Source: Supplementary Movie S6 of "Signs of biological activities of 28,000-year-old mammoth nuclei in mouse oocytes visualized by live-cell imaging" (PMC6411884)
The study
The authors take nucleus-like structures from muscle of a 28,000-year-old woolly mammoth found in Siberian permafrost, inject them into living mouse (B6D2F1) metaphase II oocytes, and follow them by live imaging. The oocyte's own chromosomes are not removed, so each oocyte holds both.

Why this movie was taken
It belongs to the assessment of DNA integrity and follows oocytes after chemical activation (strontium chloride, with cytochalasin B). Two rows show two oocytes, labelled Strong (top) and Weak (bottom) by the authors. Columns: pH2AX, H2B, and merge. pH2AX (green) is a fluorescent Fab fragment against phosphorylated H2A.X, a marker of DNA double-strand breaks; H2B-mCherry (red), made from injected mRNA, shows chromatin. Spinning-disk confocal, 51 planes 2 µm apart, every 4–5 min. The clock (h:min from the start of imaging) runs from 00:00 to 13:00; the top row is blank in the last frame. No scale bar.

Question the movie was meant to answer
How does the double-strand-break signal in the injected nuclei behave over time after oocyte activation?

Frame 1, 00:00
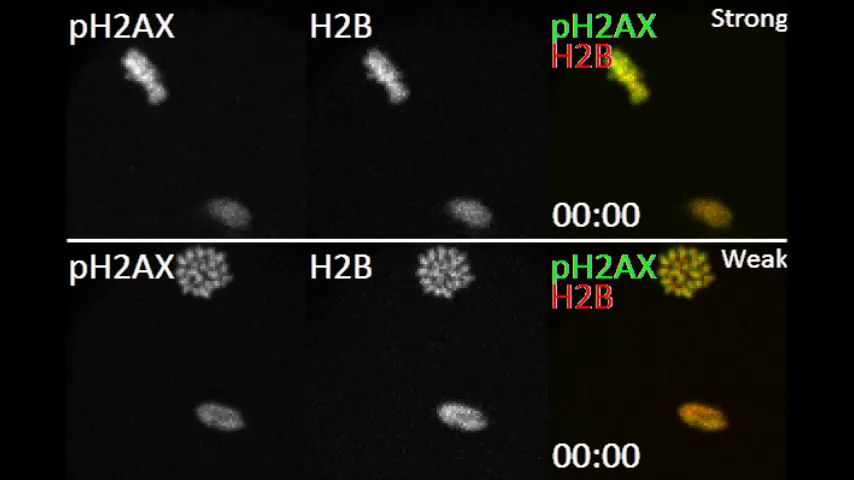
Each mouse oocyte holds two sets of chromatin: its own metaphase II chromosomes and an injected mammoth nucleus. High CDK1 activity maintains the metaphase arrest. Strontium normally triggers calcium oscillations that lead to cyclin B destruction, chromosome separation and assembly of interphase nuclei, while cytochalasin B blocks polar body extrusion. The experiment asks whether mammoth DNA, exposed to this cytoplasm and its repair machinery, carries break signalling that grows, persists or fades.

Both oocytes still look to be at metaphase II. Their chromosomes form a compact plate, seen edge-on in the Strong oocyte and face-on in the Weak one, where individual chromosomes stand apart. The mammoth nuclei lie well away from the plates as smooth ovals with no resolved chromosomes. They carry H2B-mCherry, so oocyte-made histone has reached the ancient chromatin, by exchange or simple binding.

pH2AX marks all of this chromatin, but relative to H2B it is about a third weaker on the mammoth nuclei than on the mouse plates. The plate signal probably is not damage. The related oocyte variant TH2A is phosphorylated in M phase of mouse zygotes without irradiation (PMC11094039), and the Fab might see it too; against a general H2A.X mark, antibody staining was barely detectable in undamaged oocytes of another study (PMC8740286). The modest mammoth signal could reflect breaks, M-phase kinase activity or nonspecific Fab binding. It does not yet separate Strong from Weak.

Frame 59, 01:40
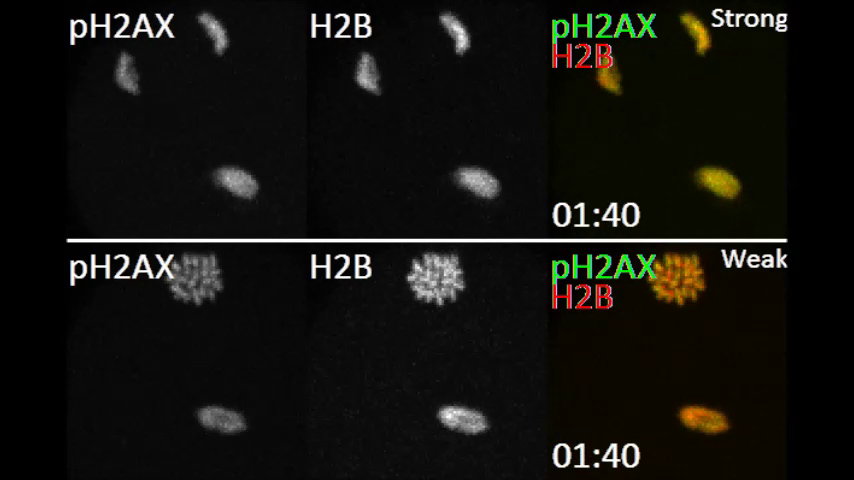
The Strong oocyte leaves metaphase II, while the Weak oocyte has not visibly done so. In Strong, the mouse plate opens into stretched strands by 00:10–00:15; its view is dark from 00:20 to 00:30, and at 00:35 the chromatin already stands as two separate masses, as expected when cyclin B destruction and separase release sister chromatids. Both sets lie inside the oocyte edge traced by the faint cytoplasmic Fab haze, in keeping with cytochalasin B. In Weak, individual chromosomes remain condensed and resolved, so this oocyte probably still has high CDK1 activity.

In Strong, the mammoth nucleus about doubles its pH2AX, but H2B rises by some 60% alongside, so pH2AX relative to H2B climbs only from about 0.73 to 0.88. Much of the gain may therefore be shared histone loading or a better view; ATM-family kinases marking breaks could supply the rest. On mouse chromatin the same ratio falls by about a third in both oocytes. Weak is still in metaphase, and there H2B-mCherry accumulation accounts for most of the fall; Strong also loses nearly a third of its pH2AX outright, which fits early loss of M-phase phosphorylation. In Weak's mammoth nucleus the ratio slips as H2B accumulates and pH2AX holds. The two oocytes now differ, but so do their cell-cycle states.

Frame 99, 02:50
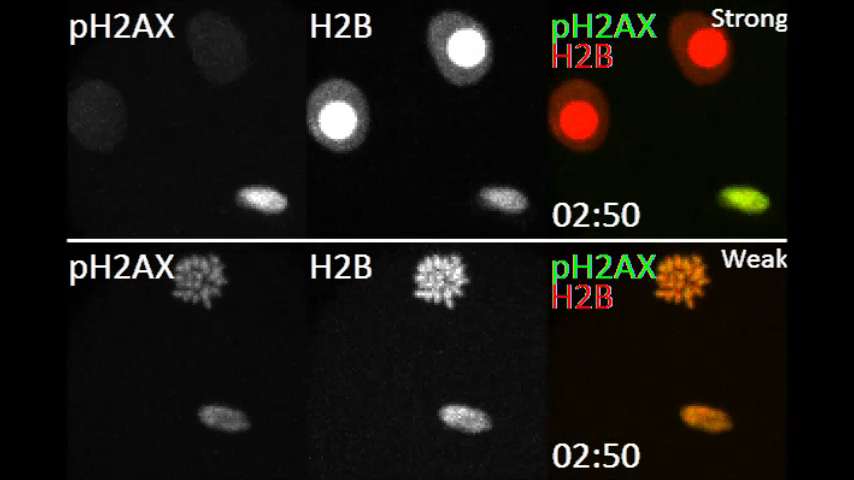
The Strong oocyte enters interphase and rebuilds its own chromatin into two pronuclei, but the mammoth nucleus does not follow. From 01:50 the mouse masses swell and round up and H2B-mCherry floods in, while the free H2B in the cytoplasm drains away, as sealed, importing envelopes would cause. H2B gathers in several round bodies that fuse stepwise into one large sphere per pronucleus by 02:50. These are probably nucleolus precursor bodies, which fuse in this way during pronuclear formation (PMC6101414), here soaking up excess H2B, so their brightness does not map DNA.

pH2AX on the mouse chromatin thins to a faint haze by about 02:15. The nuclear outlines roughly triple in area meanwhile and the signal summed over them hardly changes, so swelling alone could account for the thinning; loss of M-phase phosphorylation remains likely but is not shown. The mammoth nucleus stays compact and keeps a nearly constant H2B, yet its pH2AX rises by more than half. This is its clearest selective gain, and it coincides with interphase entry. Break signalling fits, though Fab released from mouse chromatin could also rebind there.

The Weak oocyte remains at metaphase with its mammoth signal low, so cell-cycle state still confounds the comparison.

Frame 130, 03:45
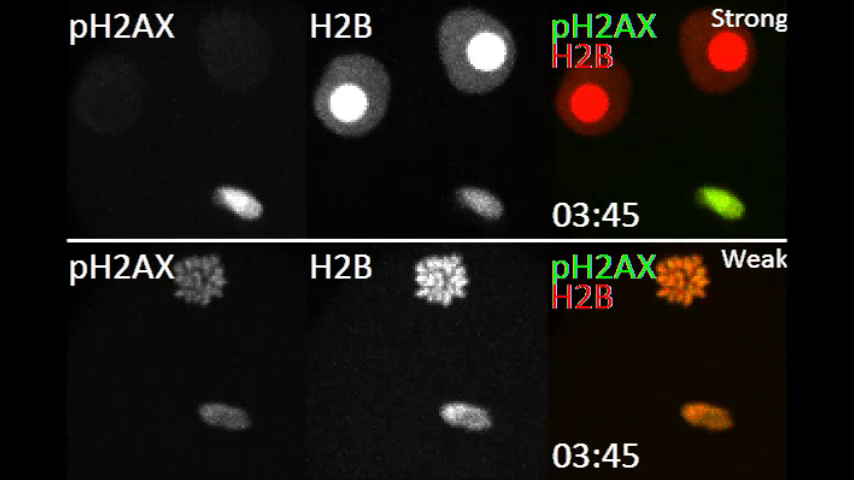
The Strong oocyte's pronuclei keep growing, while its mammoth nucleus stays compact and its break-associated signal levels off at a high value. Both pronuclei enlarge by more than a third in area around a roughly constant H2B-rich sphere, so nuclear import and envelope expansion probably continue after the nucleolus precursor bodies have merged. Their faint pH2AX haze thins further, much as dilution in a growing nucleus would predict.

On the mammoth nucleus, pH2AX grows slightly denser, but the total hardly changes after about 03:00 and the nucleus shrinks a little, so compaction could explain this last step. pH2AX relative to H2B still climbs, mainly because H2B falls by about a seventh, perhaps exchanging with a cytoplasm now drained of free H2B. Phosphorylation may be nearing balance with its removal, or the available sites may be filling; the brightest parts approach the display limit, which could hide a small gain. The mammoth nucleus also drifts and tilts, ending somewhat nearer the pronuclei. Cytoskeletal transport or cytoplasmic flow could move it.

In Weak, condensed chromosomes persist and pH2AX edges down on mouse and mammoth chromatin alike, favouring a shared cause over repair specific to mammoth DNA. The cytoplasmic Fab haze holds level, so general bleaching of the probe is not evident.

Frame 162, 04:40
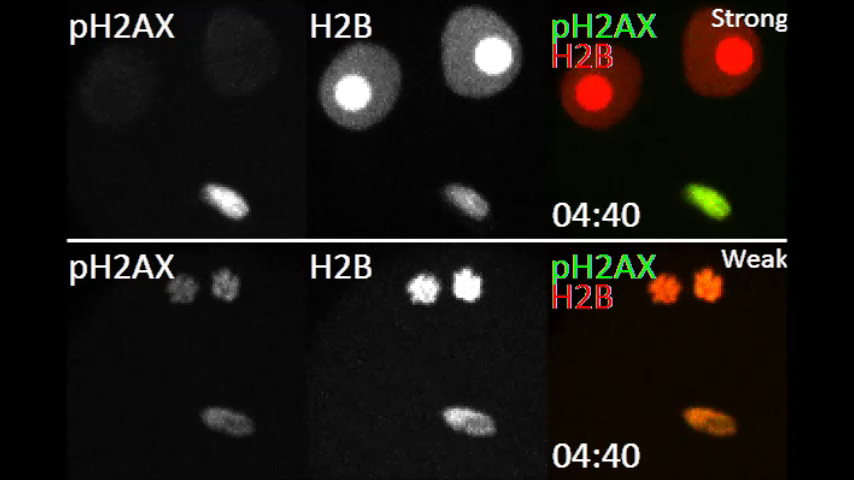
The Weak oocyte finally exits metaphase II, about four hours after Strong on a clock that starts with imaging, not with strontium. Its plate tightens by 04:20, splits by 04:30 and forms two separate compact masses by 04:40. This abrupt separation fits separase cleaving the cohesin between sister chromatids after APC/C activation, so the late exit was a delay, not a failure to activate. The sets part sideways although the plate had been face-on, so the spindle probably tilted.

The split leaves pH2AX relative to H2B on the mouse masses almost unchanged, so removal of an M-phase mark is not yet visible at anaphase. The ratio had instead stepped down at about 03:55, on mouse and mammoth chromatin together while H2B held, which points to a shared cause, such as a change in illumination or depth, not to separation. Weak's mammoth nucleus shows no accompanying rise in pH2AX, but minutes after anaphase is too early to judge; the next hour or two will allow a fairer, stage-matched comparison.

In Strong, the pronuclei expand slightly, while the mammoth nucleus remains compact and intensely pH2AX-positive, consistent with persistent break signalling.

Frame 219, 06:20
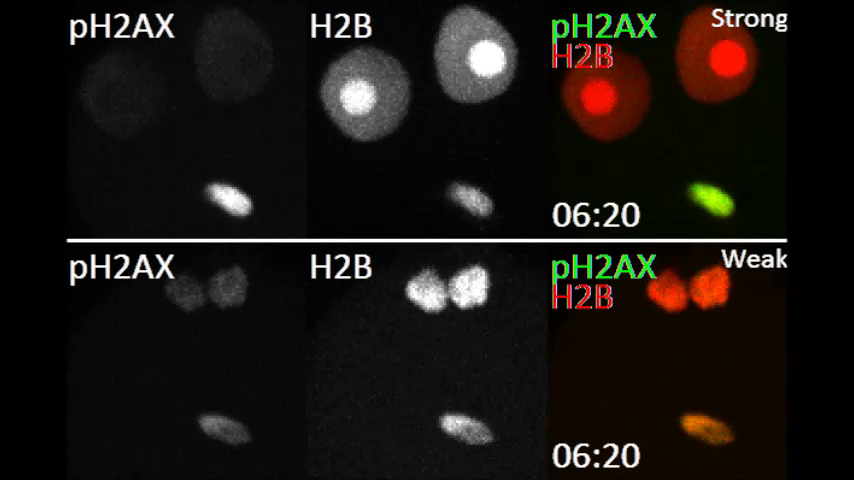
The Weak oocyte's own chromatin begins to decondense after anaphase, but its mammoth nucleus does not develop the strong break-associated signal seen in Strong. The mouse masses expand, lose their chromosome-like lobes and come to touch mainly by swelling, with their centres still about as far apart. Early nuclear re-formation is likely, although neither yet has the smooth outline or H2B-rich sphere of a pronucleus. Their pH2AX falls relative to H2B chiefly because H2B accumulates; the summed pH2AX drops only about a tenth.

Strong's mammoth signal had doubled within about ninety minutes of anaphase; Weak's dips around 05:40 and returns, with no net gain almost two hours after. Metaphase arrest alone therefore no longer explains the contrast. Fewer accessible breaks, weaker kinase recruitment or poorer Fab access could; low signal does not prove intact or repaired DNA.

In Strong, pronuclei grow slightly and their H2B-rich spheres shrink by about 5% in diameter, one also dimming, perhaps as H2B moves out onto chromatin. The pH2AX haze in one pronucleus grows by a quarter or more while its sister's stays flat. It remains under a tenth of the mammoth signal; DNA replication could add such marks, but this is a guess. The mammoth pH2AX tops out near 05:30 and holds.

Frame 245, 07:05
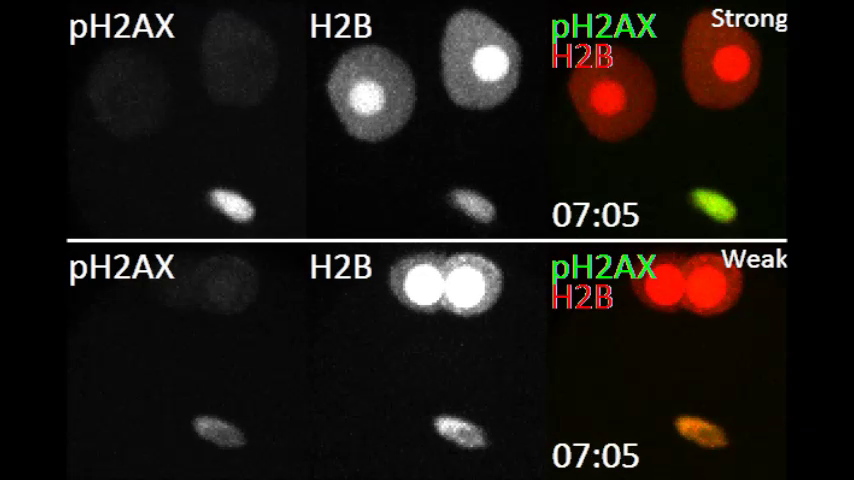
The Weak oocyte now builds two pronuclei, yet its mammoth nucleus stays compact and weakly marked. Between 06:25 and 06:35 H2B-mCherry gathers into several round bodies inside the mouse nuclei, and by 07:05 these have merged into one large sphere in each, one pronucleus finishing slightly before its neighbour. Smooth nuclear outlines appear around them and free H2B drains from the cytoplasm, implying closed, importing envelopes. Weak reaches this stage about two and a half hours after anaphase, much as Strong did, so its programme ran late but at a similar pace.

pH2AX on Weak's mouse chromatin thins to a faint haze, mostly by spreading through the swelling nuclei, since its summed signal hardly falls. Weak's mammoth nucleus gains about 15% in pH2AX, but H2B gains as much, so the two climb in step and pH2AX only returns near its level at the start. That looks like a small histone gain or a changed view, not a selective break response. At this matched stage, Strong's mammoth pH2AX had tripled while its H2B rose far less, which favours a difference between the injected nuclei, probably in break load or accessibility, although the oocytes may also differ.

Strong's mammoth nucleus remains intensely pH2AX-positive without a clear further gain.

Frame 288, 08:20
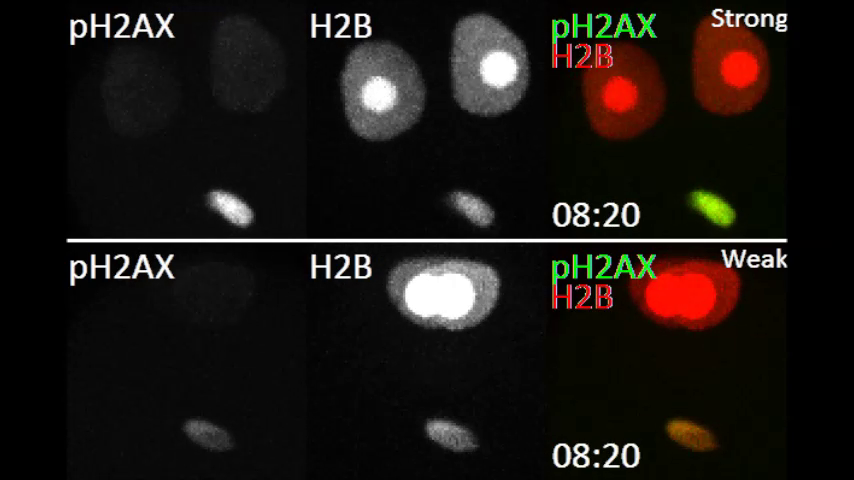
The Weak oocyte's pronuclei keep growing as they draw together, while its mammoth nucleus still raises no strong break signal. The H2B-rich spheres overlap progressively and the pronuclear outlines merge into one broad oval. This is probably one pronucleus sliding or rotating across the other in projection. Each sphere keeps its round contour for about an hour, whereas the smaller bodies merged within tens of minutes, so true fusion looks less likely, though not excluded.

Weak's mammoth nucleus dims by roughly 30% in both pH2AX and H2B without much change of shape. That parallel loss does not point to selective break repair. The cytoplasmic Fab haze stays level, so neither bleaching nor depletion of the free probe is evident; free H2B, by contrast, has been drained into the pronuclei. Oocyte-supplied H2A–H2B dimers may be leaving the ancient chromatin and not being replaced, which could lower both signals together. Nearly four hours after anaphase, a simple delay no longer explains the missing rise.

Strong's pronuclei barely change, and its mammoth pH2AX holds at a plateau. Phosphorylation and removal may have come into balance, or the available sites or Fab may be saturated.

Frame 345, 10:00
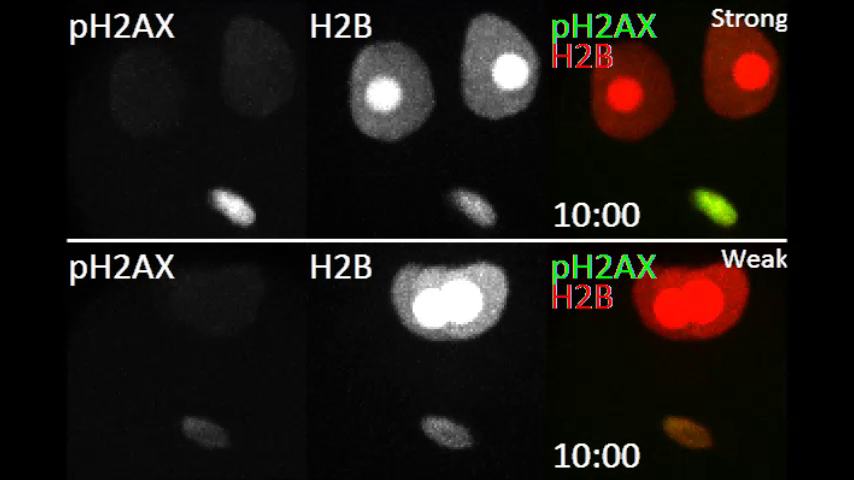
The Weak oocyte's two pronuclei stay distinct while they shift against each other, and its mammoth nucleus still gains no break signal. After heavy overlap through about 09:40, the H2B-rich spheres separate slightly and tilt by 10:00, and a notch reappears in the shared pronuclear outline. This supports projection overlap over the fusion that was left open. The pronuclei enlarge slightly and their chromatin region brightens in H2B by about a fifth, suggesting continued histone import, though overlapping nuclei also add signal in projection.

Weak's mammoth nucleus keeps its shape as pH2AX fades by about 30% and H2B by about 20%. With the cytoplasmic Fab level steady, a real loss of bound Fab is more likely than bleaching. Dephosphorylation, loss of H2A.X with its dimer partner or poorer Fab access could each cause it; it is not evidence of repair.

In Strong, the mammoth nucleus holds both its high pH2AX and its H2B, so break signalling probably persists, although near-saturated display could hide small changes. Strong's pronuclei barely change and keep only a faint pH2AX haze, a tenth or less of the mammoth signal, so the strong response remains confined to the injected nucleus rather than spreading to mouse chromatin in the same cytoplasm.

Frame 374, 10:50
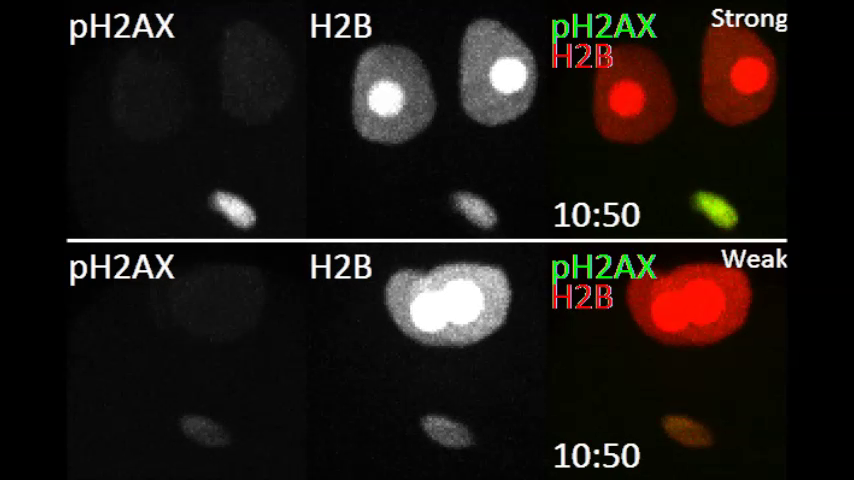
Both oocytes now seem settled in interphase, and neither mammoth nucleus visibly changes its damage response. In Weak, the pronuclei continue to jostle: their H2B-rich spheres draw closer together by 10:40 and part again by 10:50, when the notch between the two nuclear outlines returns. This reversible movement further supports two separate nuclei overlapping in projection. Their joint outline widens slightly, but shifting positions could account for this as well as growth.

In Weak's mammoth nucleus, pH2AX is marginally fainter while H2B and shape hold. Slow dephosphorylation or loss of Fab is possible, but the change is too small to indicate repair. More than six hours after anaphase, this nucleus still has not developed the response seen in Strong.

Strong's mammoth nucleus stays compact and intensely pH2AX-positive, perhaps slightly dimmer, while its pronuclei remain nearly unmarked. Its break signalling therefore probably persists, with no sign that the oocyte is resolving it or building a pronucleus from this chromatin.

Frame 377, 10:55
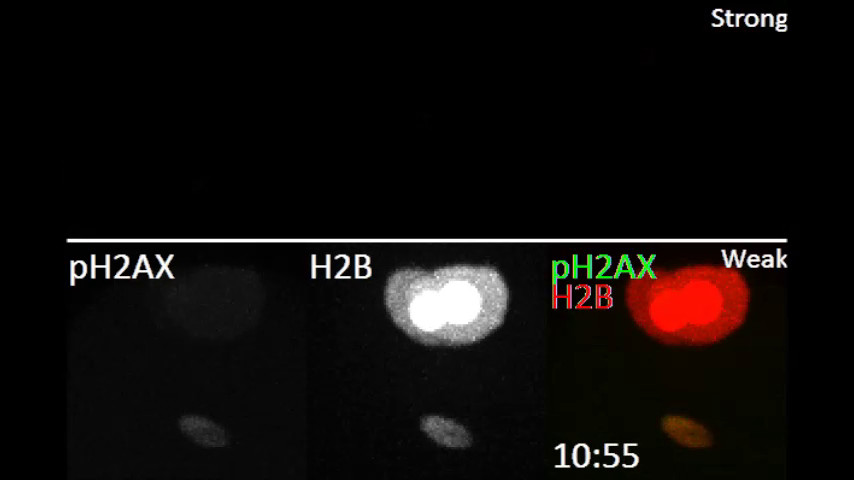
The Weak oocyte remains in interphase with no visible change over these five minutes. Its two pronuclei still overlap, with the notch between them retained, and its mammoth nucleus stays compact and only faintly marked by pH2AX. A quiet interval this short is expected and tells us nothing new about repair.

The Strong oocyte's record ends here. Its panels go blank together, labels and clock included, so this is the end of the displayed series, not loss of the break signal, nuclear breakdown or cell death. Its last view, about ten hours after anaphase, showed an intensely pH2AX-positive mammoth nucleus beside nearly unmarked pronuclei. Whether that signalling later resolved, or whether the oocyte went on to enter mitosis, cannot be judged. Weak is now a little over six hours past anaphase, so its remaining frames can still be compared with Strong's earlier plateau at a matched stage.

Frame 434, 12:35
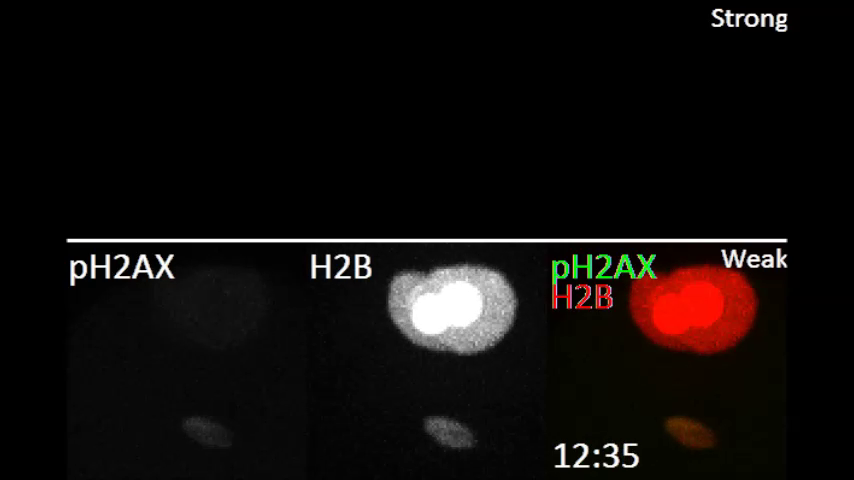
The Weak oocyte stays in interphase and slowly enlarges its pronuclei, while its mammoth nucleus still mounts no strong break response. The joint pronuclear outline broadens by about a tenth, with a shallow notch between the two nuclei at the end, so import into intact envelopes probably continues, although changing overlap also alters the outline. The H2B-rich spheres shift against each other but keep separate contours, again arguing against fusion.

The mammoth nucleus holds its compact oval shape as pH2AX fades by about a quarter and H2B by somewhat less. The free Fab in the cytoplasm stays level, so bleaching or drainage of the probe into the growing pronuclei is not evident. Net dephosphorylation is possible, but loss of oocyte-supplied histone dimers would look similar, so repair cannot be inferred. Weak is now eight hours past anaphase, a stage at which Strong's mammoth nucleus had long held its bright plateau. The contrast has therefore outlasted the difference in timing, supporting a real difference in break load, accessibility or oocyte response. Neither pronucleus breaks down or condenses its chromatin, so mitosis has not begun.

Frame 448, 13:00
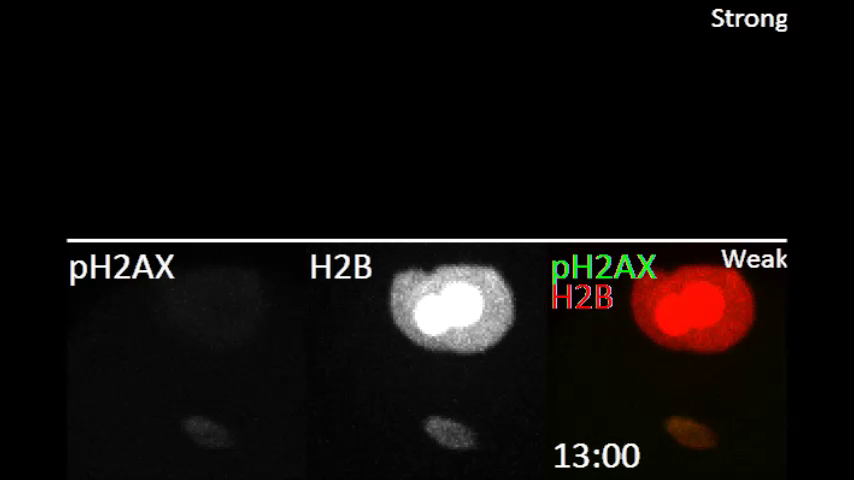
The Weak oocyte ends the record still in interphase, eight and a half hours after anaphase, with no visible change in its mammoth nucleus's damage response. Its joint pronuclear outline widens and narrows slightly as the two nuclei jostle, with no clear net growth over these last minutes. The H2B-rich spheres keep separate contours, and no chromatin condenses for mitosis.

The mammoth nucleus stays compact, with pH2AX still above the cytoplasm but at less than a third of its level at the start, while H2B remains clear at about half. It never swelled into a pronucleus.

Across the movie, then, pH2AX on mouse chromatin thinned in both oocytes, largely as the pronuclei swelled, whereas the mammoth nuclei diverged: one gained a strong, lasting signal, the other recovered briefly with its H2B as the pronuclei formed and then faded. The cytoplasmic Fab level held throughout, so that fading is more than bleaching, but H2B left the nucleus too, and fading alone does not show repair. The oocyte can evidently mark ancient chromatin with this signal. With one oocyte of each kind, nuclear damage, accessibility and oocyte differences cannot be fully separated.

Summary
An activated mouse oocyte leaves metaphase II when cyclin B destruction and separase part its chromatids; falling kinase activity then lets it build interphase nuclei. Strong separated its chromosomes by 00:35, and Weak only at 04:30–04:40. Each formed two pronuclei, whose H2B-rich bodies merged into one large sphere per nucleus by 02:50 in Strong and 07:05 in Weak, as free H2B drained from the cytoplasm. Both chromatin sets stayed inside the oocyte, in keeping with cytochalasin B. Mouse pH2AX thinned to a faint haze in each; swelling of the nuclei could explain most of this, with loss of M-phase phosphorylation likely but not separately shown.

The mammoth nuclei took up or bound H2B-mCherry but stayed compact, without visible chromosomes or pronuclear swelling. Strong's pH2AX first rose largely in step with H2B, then selectively as the pronuclei formed (01:40–03:15). It tripled, peaked near 05:30 and kept almost nine-tenths of its peak at the end of its record near 10:55. Weak's drifted down, recovered with H2B to about its starting level near 06:50, then faded to under a third by 13:00. Weak's pronuclei overlapped and jostled without clear fusion. Neither oocyte was seen entering mitosis.

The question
The movie answers partly. After activation, pH2AX in the injected nucleus can rise and persist, as in Strong (00:00 against 03:45, 07:05 and 10:50), or stay low and fade, as in Weak (07:05, 10:50, 13:00). Strong's rise is local to the mammoth nucleus; one of its pronuclei gained only a faint haze. Weak's late activation does not explain its low signal, which persisted eight hours after anaphase. Nor does M phase forbid the mark: in the companion record before activation, an arrested oocyte's mammoth nucleus gained pH2AX and H2B together for three hours.

Strong's course fits lasting break signalling. Weak's fading is not simple bleaching, since cytoplasmic Fab stayed level, but it cannot be called repair, because H2B also left and histone exchange could remove both. Two oocytes give no frequencies, and no frame measures DNA breaks directly.

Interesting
First, both mammoth nuclei resist the cytoplasm's cell-cycle state. Weak's stayed a smooth oval through more than four hours of metaphase, and neither swelled beside growing pronuclei (03:45, 10:50). Great age may not be needed: in a companion movie an injected elephant nucleus also stayed mostly compact, budding only small pronucleus-like pieces. Cross-linked chromatin or lack of a functional envelope could contribute. The observation is firm, the cause a guess. Injecting fresh and fixed muscle nuclei, then staining lamins and nuclear pores, would test it.

Second, H2B-mCherry concentrates in spheres that merge stepwise within pronuclei. Small nucleolus precursor bodies fuse into one in mouse pronuclei (PMC6101414) and may store excess histone; I am fairly confident of the merging, less of their identity. DNA dye, nucleophosmin staining, photobleaching recovery and lower mRNA doses would help.

Third, Weak's anaphase came about four hours after Strong's, then pronuclei formed at a similar pace. The clock starts with imaging, and three oocytes in companion movies divided roughly three to four hours in, so Strong may be the early one. Imaging delay, weak calcium signalling or an active spindle checkpoint could each explain the gap. Timing from strontium addition, calcium imaging and uninjected controls would discriminate.

